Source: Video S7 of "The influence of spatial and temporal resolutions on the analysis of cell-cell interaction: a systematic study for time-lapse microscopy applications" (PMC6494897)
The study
The authors use simulated videos and real co-cultures to examine how pixel size and frame rate bear on automatic cell tracking and on measures of cell motility and cell-cell interaction. In the real experiments, unlabelled human HER2+ breast cancer cells (BT474) and immune cells (PBMCs from healthy donors), seeded at about 1:10, are embedded in a 3D collagen I gel in a microfluidic chamber.

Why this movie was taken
It is one of six regions of interest (Videos S6-S11) cropped from the control experiment (target cells not treated). Each crop is centred on one target cancer cell. Single panel, transmitted light, greyscale, no fluorescent marker. Images were acquired every 20 s for 3 h at 0.454 µm/pixel, so the 301-pixel crop is about 137 µm wide. The 541 frames fit 3 h at 20 s, but only about half are distinct, so the true interval between different images is unsure. No clock or scale bar.

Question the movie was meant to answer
How do immune cells move around a target cancer cell in the control condition, and do they interact with it, and for how long?

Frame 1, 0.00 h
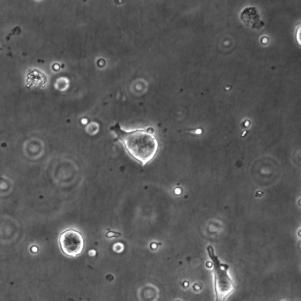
This is a small piece of a tumour-immune co-culture: HER2+ BT474 breast cancer cells and healthy-donor PBMCs share a 3D collagen gel. The cancer cells grip the fibres through adhesions and mostly stay put. In other 3D collagen studies, lymphocytes crawl amoeboidally, driven by actin at the front and myosin contraction at the rear, and pause on cells they touch. Untreated targets give the baseline: how often immune cells meet a tumour cell by ordinary wandering, and how long they stay. Without labels, identity rests on size and shape, so the PBMC subtypes cannot be told apart.

The central target cell, roughly 15-20 µm across, looks intact and anchored, with a smooth, continuous margin, a broad process reaching out on one side and a pointed opposite end, probably where it pulls on collagen. A small round body sits against its upper edge; it could be an attached immune cell or a bleb, and only its later movement can decide. Another cancer cell is rounded, while a third is elongated with a small cell beside its extension. Most small cells are round, but a few are drawn out or tailed, suggesting polarised migration. Two coarsely granular cells are probably dying or dead. Ringed, blurred cells lie at other depths, so apparent overlap need not mean contact.

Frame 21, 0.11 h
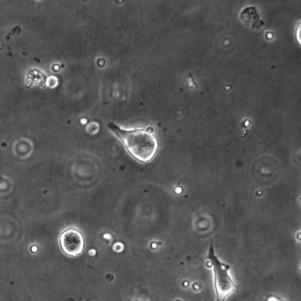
The immune cells are split between fast crawlers and cells that barely move, and no crawler has visibly engaged the target. The tailed cell beside the target has travelled roughly 23 µm past it without touching, about 3.5 µm/min if the time labels hold. It alternates between drawn-out and compact shapes, as expected of amoeboid crawling driven by actin protrusion and rear contraction. Several out-of-focus cells also shift position, so migration continues at other depths.

Another immune cell has come up against a granular, probably dying cell and sharpened into focus, meaning it also changed depth. Contact is plausible, but a chance meeting cannot be excluded.

The target is remodelling its anchorage: its forked process has become one longer taper, while the opposite point has pulled in and rounded, probably through release of an adhesion there. The small body on its edge has stayed put, which argues against a quickly retracting bleb, though a stationary cell or stable bleb remains possible.

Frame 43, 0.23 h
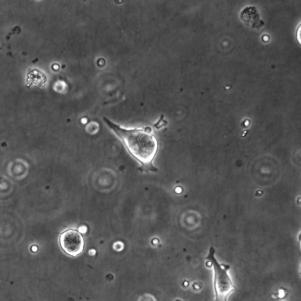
Two immune cells have closed in on cancer cells, and one appears to have made contact. A crawler has covered about 23 µm to the target (roughly 3 µm/min if the labels hold), flattening into a forked shape close to the small edge body. The fork probably reflects actin protrusions probing the collagen or target surface, but a narrow gap remains, so this is approach rather than proven contact. Another immune cell has reached the rounded cancer cell and stayed against it, compact, for about 3-4 minutes; adhesion or a simple pause would look alike so far.

By contrast, the immune cell at the granular cell changed shape and moved away, favouring a brief encounter over stable attachment or engulfment.

The target is tightening its grip at both ends: its long process has lengthened and thinned, and its rounded pole, which had withdrawn, has grown short forked protrusions, probably new collagen adhesions. These began before the crawler arrived, so they are not evidence of a response to it. The target remains intact.

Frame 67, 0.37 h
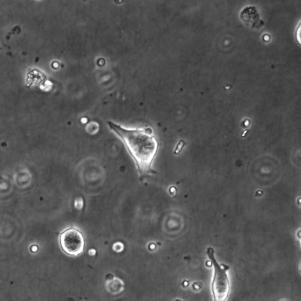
The immune cells are making brief visits and moving on, so the encounters so far look like wandering rather than capture. The crawler that reached the target's edge left almost at once, moved about 14 µm away, then rounded up, changed direction and is elongating again. Such pauses probably let an amoeboid cell rebuild its front. It has not come back into contact.

The cell resting on the rounded cancer cell edged off slowly while compact, then stretched and moved faster, ending about 12 µm away. This favours a pause or weak adhesion over a stable conjugate. Near the granular cell, an immune cell has drifted back and again overlaps it, so the earlier departure was not final. Repeated contact may mean attraction or local confinement.

The target's lower pole has pushed out several micrometres, while its long process, after holding steady, has shortened slightly. It is probably redistributing traction between adhesions. The small edge body remains fixed, and no damage is visible.

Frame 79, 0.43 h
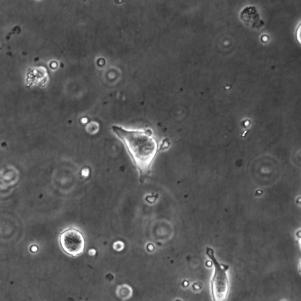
The immune cell that had left the target has come back and now appears to touch it, so its departure was a turn rather than a loss of interest. It curved in to the flank at about 0.41 h, flattened against the margin and slid several micrometres along it. After about 1-2 minutes it still touches by a narrow tip, while its body has begun to stand away. This looks like weak, mobile adhesion or surface scanning; chance return is equally possible.

Below the target, a round immune cell has polarised and crawled about 10 µm without touching, showing that compact cells can resume migration. The cell that left the rounded cancer cell continued about 14 µm further before compacting. Another has moved from the edge of the granular cell to overlap it more fully; engulfment cannot be distinguished from crawling over it.

The target has withdrawn its long process about 3 µm and lost a side protrusion at its lower pole. Retraction began before contact, probably reflecting adhesion turnover, and its body remains intact.

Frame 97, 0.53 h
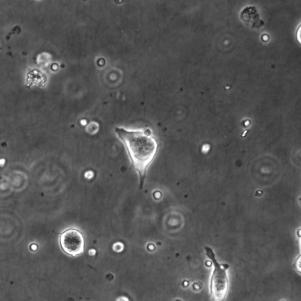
The immune cell has let go of the target, so its second visit was also brief. It slid along the flank and was clearly free by 0.47 h, so apparent contact lasted no more than about 2-4 minutes if the labels hold. It then crawled roughly 26 µm at about 4 µm/min, first outward, then compacting and swinging round, and now lies about 20 µm from the margin. Departing at crawling speed favours weak adhesion or surface scanning over a stable conjugate.

The immune cell over the granular cell has slid off, leaving that cell in place and still granular. This argues against engulfment and favours crawling over or beneath it. Below the target, the recently polarised immune cell has rounded up and stopped.

The target has thinned its lower pole into a spike about 3 µm longer, while its opposite process has shortened by about 1-2 µm, probably shifting traction between collagen adhesions. The spike nears the resting immune cell without touching it. The target's body and attached small body appear unchanged.

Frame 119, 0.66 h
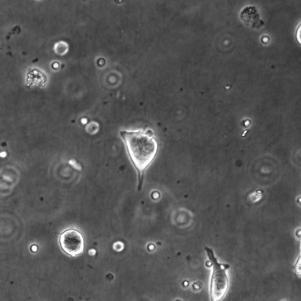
Free migration continues around the target, with no new encounter. The two immune cells lying about 20 µm away on opposite flanks have both moved further off. One crawled about 37 µm at nearly 5 µm/min, blurring briefly at about 0.62 h as it probably changed depth, then stretched out over a small dark body. The other stayed almost in place until 0.62 h, then elongated and moved about 8 µm, consistent with a pause to rebuild a leading edge. It now overlaps a defocused cell, so contact there is doubtful.

The immune cell that slid off the granular cell has drifted another 9 µm while staying round, further weakening the idea of engulfment or lasting attachment.

The target has withdrawn its long process another 2 µm or so and lengthened its spike by about 1 µm, leaving a teardrop-shaped body. With no immune cell touching that process, the retraction probably reflects its own adhesion turnover and contractility. The small edge body remains, and the target shows no blebbing or lysis.

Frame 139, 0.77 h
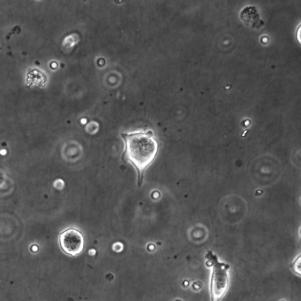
The immune cells are still crawling past other cells without forming lasting pairs, and none has returned to the target. The one overlapping a defocused cell compacted, then moved about 12 µm and is clear. That neighbour shifted about 9 µm the opposite way, so they probably passed at different depths. The crawler over the small dark body left it behind, blurring as it moved about 12 µm and probably changed depth, which argues against uptake. A round immune cell near the granular cell, probably the one that slid off it, has now elongated and moved 5-6 µm away.

The target has reversed its spike growth, shortening it by about 2 µm, while its body rounds and a thin edge spreads along the flank below its side process. This is probably local protrusion with adhesion turnover, since no immune cell touches there. The elongated cancer cell's extension shortened and became knobbly near the end of the interval. A small cell sits beside it, but was there long before, so causation is unproven.

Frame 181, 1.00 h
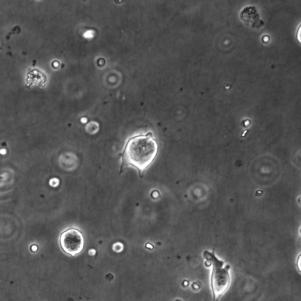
The target is giving up its old anchorage and rounding up, although no immune cell in focus has touched it. Its lower spike has shortened gradually by another 4-5 µm to a stub, moving away from the resting immune cell below. The sharp corner of its side process persisted to about 0.92 h, then rounded off, while a thin fibre now runs down that flank. Adhesion release and cortical contraction probably explain this, and the fibre may be a new protrusion or a retraction fibre. The margin and small edge body persist, without lysis.

Two defocused immune cells passed in opposite directions, covering about 35 and 19 µm. The faster one ends near the elongated cancer cell but at another depth, so contact is doubtful. That cancer cell's knobbly extension has become a smoother arm beside the persistent small cell, favouring reversible remodelling over damage. Beside the target, another immune cell changed depth but barely advanced, showing that some cells explore locally.

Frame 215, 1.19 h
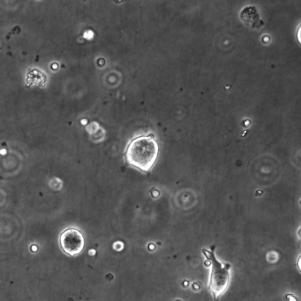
The target is finishing its detachment on the flank and lower pole, and still no in-focus immune cell touches it. The thin fibre beside its flank persists to about 1.06 h, shortens to a stub and is gone by the end, along with the lower spike. This favours a retraction fibre over a new protrusion, with cortical tension then smoothing the cell into a blunt lemon shape. The margin and small edge body persist, without lysis.

A defocused immune cell crawls roughly 30 µm (nearly 3 µm/min if the labels hold) to the pair beside the target, overlaps it for several minutes and ends on the target-facing side, about 10 µm from the target. The pair barely moves, so it probably passed at another depth.

The defocused cell near the elongated cancer cell moved away, then turned and sharpened, weakening the case for contact. That cancer cell's arm has thinned into a fork. Below the target, the resting immune cell briefly elongated but rounded again without advancing, probably a failed polarisation.

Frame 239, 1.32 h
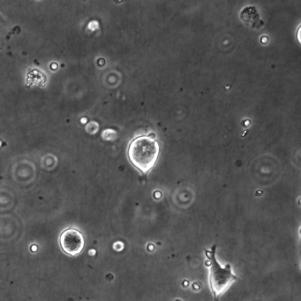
A second immune cell has now probed close to the target without visibly touching it. The crawler that overlapped the pair beside the target pulled clear by 1.26 h and sharpened into focus, leaving the pair in place, which supports passage at another depth. It came within roughly 4-5 µm of the target at 1.28 h, backed off about 4 µm, then elongated again. Such reversals suggest local exploration rather than steady pursuit.

The target's rounding was not final, correcting my earlier reading of completed detachment: from about 1.26 h its lower pole has drawn into a point, restoring a teardrop shape. It is probably renewing collagen adhesion and traction there. The small edge body persists and there is no lysis.

The elongated cancer cell grew a pointed side process around 1.28 h, as another immune cell crawled some 14 µm toward it. That cell turned away without clear contact and was lost from view, so the timing may be coincidental.

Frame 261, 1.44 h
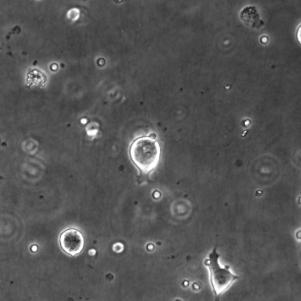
The immune cell that probed near the target has abandoned it and looped back to the neighbouring pair, supporting local exploration over pursuit. It rounded up and curved away for about 10 µm until 1.38 h, then turned and moved about 9 µm, fastest at the end, to overlap the larger member of the pair. Since it crossed this pair earlier without displacing it, passage at another depth remains as plausible as contact.

Other immune cells pause and restart. One defocused cell held still until about 1.38 h, then passed over another and ended about 11 µm away; a second stayed put until the final minute, then shifted about 6 µm.

The target has broadened its pointed lower pole into a flared, two-pronged base, supporting renewed collagen attachment, probably through actin-driven protrusion. Its body and small edge body persist without lysis. The elongated cancer cell has merged its forked arm into one blunt extension but has kept its pointed side process, which has now lasted about 9 minutes with no immune cell in focus beside it. It is probably a collagen adhesion rather than a passing response to the immune cell that came near.

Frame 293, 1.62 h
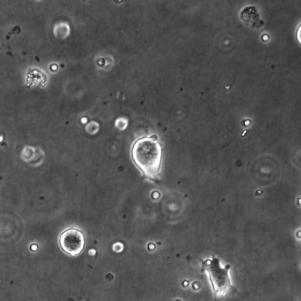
An immune cell has crossed the neighbouring pair a second time and again left it unmoved, making passage at another depth, or very weak adhesion, more likely than a stable conjugate. It slid off by about 1.51 h, headed toward the target, then veered along its flank at slower speed. After about 19 µm of travel it remains roughly 7 µm from the margin, so there is still no visible contact. A defocused immune cell likewise approached the pair, turned back and covered over 30 µm before overlapping a stationary small cell, where contact is doubtful.

The target has merged its two lower prongs into a broad, asymmetric foot, seen first as a filled base by about 1.56 h and then as a sideways-leaning taper. Actin-driven spreading and new collagen adhesion probably explain this. It does not touch the resting immune cell below, and there is no lysis.

The elongated cancer cell has shortened its main arm by about 4 µm and lost its side point, while small spikes grew at its upper corners, probably redistributing traction.

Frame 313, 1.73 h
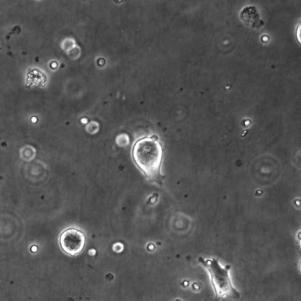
An immune cell has crept back to within about 1-2 µm of the target's flank, the closest since the early contacts, but touching is unproven. It first moved away from the target's side along its upper edge, elongated at about 1.66 h, then reversed and covered most of the approach by 1.72 h. It has since blurred, probably changing depth. Such reversals still fit local searching better than homing.

The defocused immune cell left the small cell it overlapped, which stayed put, so passage at another depth is likely. It crawled about 15 µm to a similarly blurred cell moving toward it; they have overlapped since about 1.69 h, making contact plausible. A newcomer crawled about 17 µm, then rounded up.

Below the target, the resting immune cell has polarised again at the very end, barely advancing. The target's foot has leaned further sideways into a ragged edge, probably renewed protrusion, without visible contact or lysis. The elongated cancer cell has extended points at opposite ends, probably new collagen adhesions.

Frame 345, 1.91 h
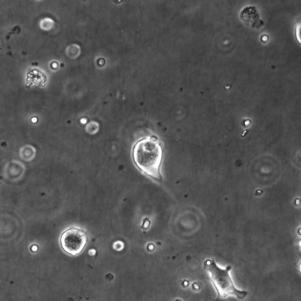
An immune cell has reached the target and seems to have stayed with it longer than any earlier visitor. It met the flank at about 1.75 h, blurred as it probably changed depth, and slid up to the target's shoulder by about 1.84 h. It then met the upper margin as an irregular bright patch at 1.88 h, and by 1.91 h a larger, brighter ring lies within the target's upper outline, where only a small faint ring, perhaps a vesicle, sat before. The immune cell has probably crawled over or under the target, although a change in the target's own vesicle or, less likely, internalisation remain possible. There is no lysis.

The newly polarised immune cell below crawled away, turned back and covered some 30 µm, ending about 12 µm from its start. The defocused pair separated by 1.79 h, favouring a brief crossing over a lasting conjugate.

The target has drawn its ragged foot into a single point, probably by concentrating traction on fewer adhesions; the faint line beyond its tip is the edge of a defocus ring, not a tensed fibre. The elongated cancer cell withdrew one corner and flared the opposite foot, probably shifting adhesion.

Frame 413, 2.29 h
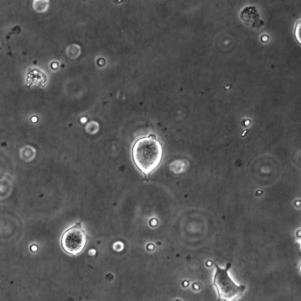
The target's longest visitor has come back out. A bright ring, later a compact granular disc, shifted about within the target's upper outline until about 2.05 h. It then straddled the margin at 2.06 h, drew out until it touched by a narrow tip near 2.08 h, and pulled free within a minute. This continuous exit shows that the immune cell had most likely crawled over or under the target and argues strongly against internalisation. Counted from its first flank contact, the association lasted about 19-20 minutes, and it left the target intact. The immune cell then moved down, met the lower flank around 2.22 h while blurring, and backed off to about 3 µm, again without lasting attachment.

The target retracted its tail by 1.97 h, rounded, then drew out a new downward point with tiny projections, probably renewing adhesion. No lysis is visible.

The immune cell below crawled a few micrometres, rounded by about 2.04 h and stopped. The rounded cancer cell grew a small point, while the elongated one drew its upper edge off its small neighbour, which did not follow. This argues against firm attachment, though a thin point still reaches close to that cell.

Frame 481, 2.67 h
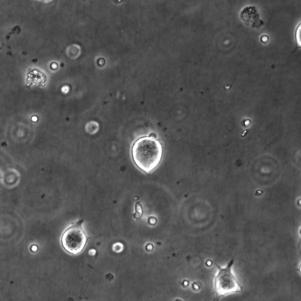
The immune cell has returned to the target, crossed to its other side and left, so even its repeated visits have not become stable attachment. It touches the lower flank at about 2.33 h, flattens along it and emerges beside the lower tip by 2.40 h, so it probably passed around or under it. It turns back, abuts the target at about 2.47 h and stays against the tip until about 2.57 h, giving some 6 minutes of apparent contact. It then becomes ragged and detaches by about 2.60 h, elongates and travels about 16 µm toward the resting immune cell, which briefly puts out a protrusion before the two touch.

The target's tail shortens during that tip contact, leaving a blunt end. Earlier retractions without visible contact make ordinary adhesion turnover as likely as a response. No lysis is visible.

The neighbouring pair has separated. Its smaller member, compact and in place until now, elongates at about 2.37 h, crawls off and rounds up again some 16 µm away, so its long stillness was a reversible rest. The elongated cancer cell pulls in its lower feet and becomes compact, probably through contraction and adhesion release, while a small knob on its upper edge lengthens into a thin spike.

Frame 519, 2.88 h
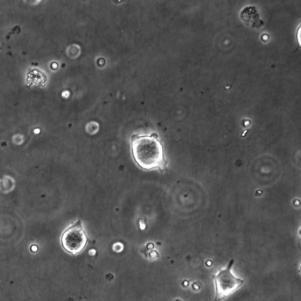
The immune cells are meeting one another rather than the target, and these contacts are also brief. The cell that left the target's tip meets the resting immune cell by 2.70 h, and the resting cell becomes elongated. They overlap or touch until about 2.77 h, roughly 4-5 minutes, then lie about 15 µm apart at 2.81 h. Contact may have prompted that polarisation, but this cell has polarised alone before. Which partner went which way is unclear; one crawls on to a stationary small cell and overlaps it through the end. Farther off, a defocused immune cell sharpens as it overlaps a compact one, then they part by 2.84 h.

The target loses its downward point by 2.77 h, then extends a ragged lower corner and an upper corner, becoming squarer. With no visible immune contact, this is probably renewed protrusion and collagen adhesion; the margin remains intact, without lysis. The elongated cancer cell likewise sharpens its side and lower points, so its compaction was reversible.

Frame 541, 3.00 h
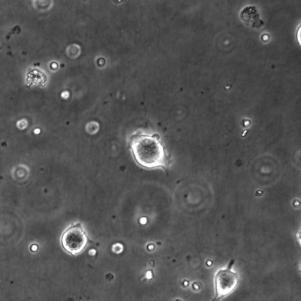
The immune cells end the movie still forming brief contacts, with none in focus touching the target. The crawler at the stationary small cell first wraps around one side of it as a broad, irregular crescent at 2.90 h. It then slides beneath it, and by 2.96 h pulls away with a thin trailing process, ending about 12 µm off. The small cell is left in place, suggesting surface scanning with weak adhesion. The crawler's former partner briefly elongates sideways, then rounds up, probably another failed polarisation.

The target sharpens its lower corner into a short point and spreads thin, ragged edges there and at its upper shoulder, probably renewing adhesion through actin protrusion. The elongated cancer cell meanwhile withdraws its side point and rounds but keeps its thin upper spike, and the rounded one keeps its small point.

Across these 3 hours, untreated conditions produced repeated visits, mostly lasting minutes (the longest about 20), but no stable conjugate with the target and no visible lysis. Contact at other depths cannot be excluded.

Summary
Two kinds of movement share this collagen gel. The cancer cells stay anchored and continually rework their grip, probably through adhesion turnover and contraction. Some immune cells crawl at roughly 3-5 µm/min if the time labels hold, alternating between stretched and compact shapes, while others barely move. The target begins with a broad process, draws out a lower spike by 0.53 h, is rounded by 1.19 h, tapers again by 1.91 h and ends squarer with ragged edges. Its body shifts only a few micrometres. Immune cells visit at about 0.41-0.47 h, come close without visible touching at 1.28 and 1.72 h, and return from 1.75 h, when one slides onto the target, probably crawls over or under it, and emerges at 2.06-2.08 h. Further encounters follow until about 2.6 h, after which immune cells mainly meet one another. The elongated cancer cell loses its long arm and lower feet and becomes compact, keeping one thin spike. No visible lysis or lasting conjugate forms with the target.

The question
Partly answered. Immune cells wander, pause, reverse and sometimes return to the target, as expected of local searching, although weak attraction cannot be excluded. Apparent contacts last about 2-4 minutes at 0.41-0.47 h, about 4 minutes at 2.33-2.40 h and about 6 minutes at 2.47-2.57 h. The longest association, from 1.75 to 2.08 h, lasts about 19-20 minutes; the ring inside the target at 1.91 h belongs to it, and the visitor can be seen leaving across the margin, so it was not internalised for good. The target's margin remains intact at 3.00 h. Single-plane imaging cannot prove membrane contact or signalling, durations rest on the stated 20 s interval because there is no clock, and one target cannot establish the control rate.

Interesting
The small body on the target's upper edge persists for 3 h and shifts with the target by a few micrometres, so attachment is likely. At about 3 µm it seems small for a lymphocyte; it may be a stable bleb, vesicle or adherent fragment (identity unsure). Membrane dye, CD45 and annexin V labelling with confocal imaging could decide.

The target repeatedly withdraws and regrows processes without visible immune contact. I am confident of the remodelling, but adhesion turnover as its cause is a guess. Paxillin and actin reporters with collagen imaging, in cultures with and without PBMCs, would test this and any immune influence.

Several small round cells hold their positions throughout, while another below the target rests, polarises, crawls and stops again. The smaller member of the neighbouring pair stays compact for over 2.3 h, then elongates and crawls off, so long stillness alone does not mean death. The cells that never move could be quiescent, trapped, dying or a different subtype; viability dyes, subset markers and 3D tracking would separate these possibilities.

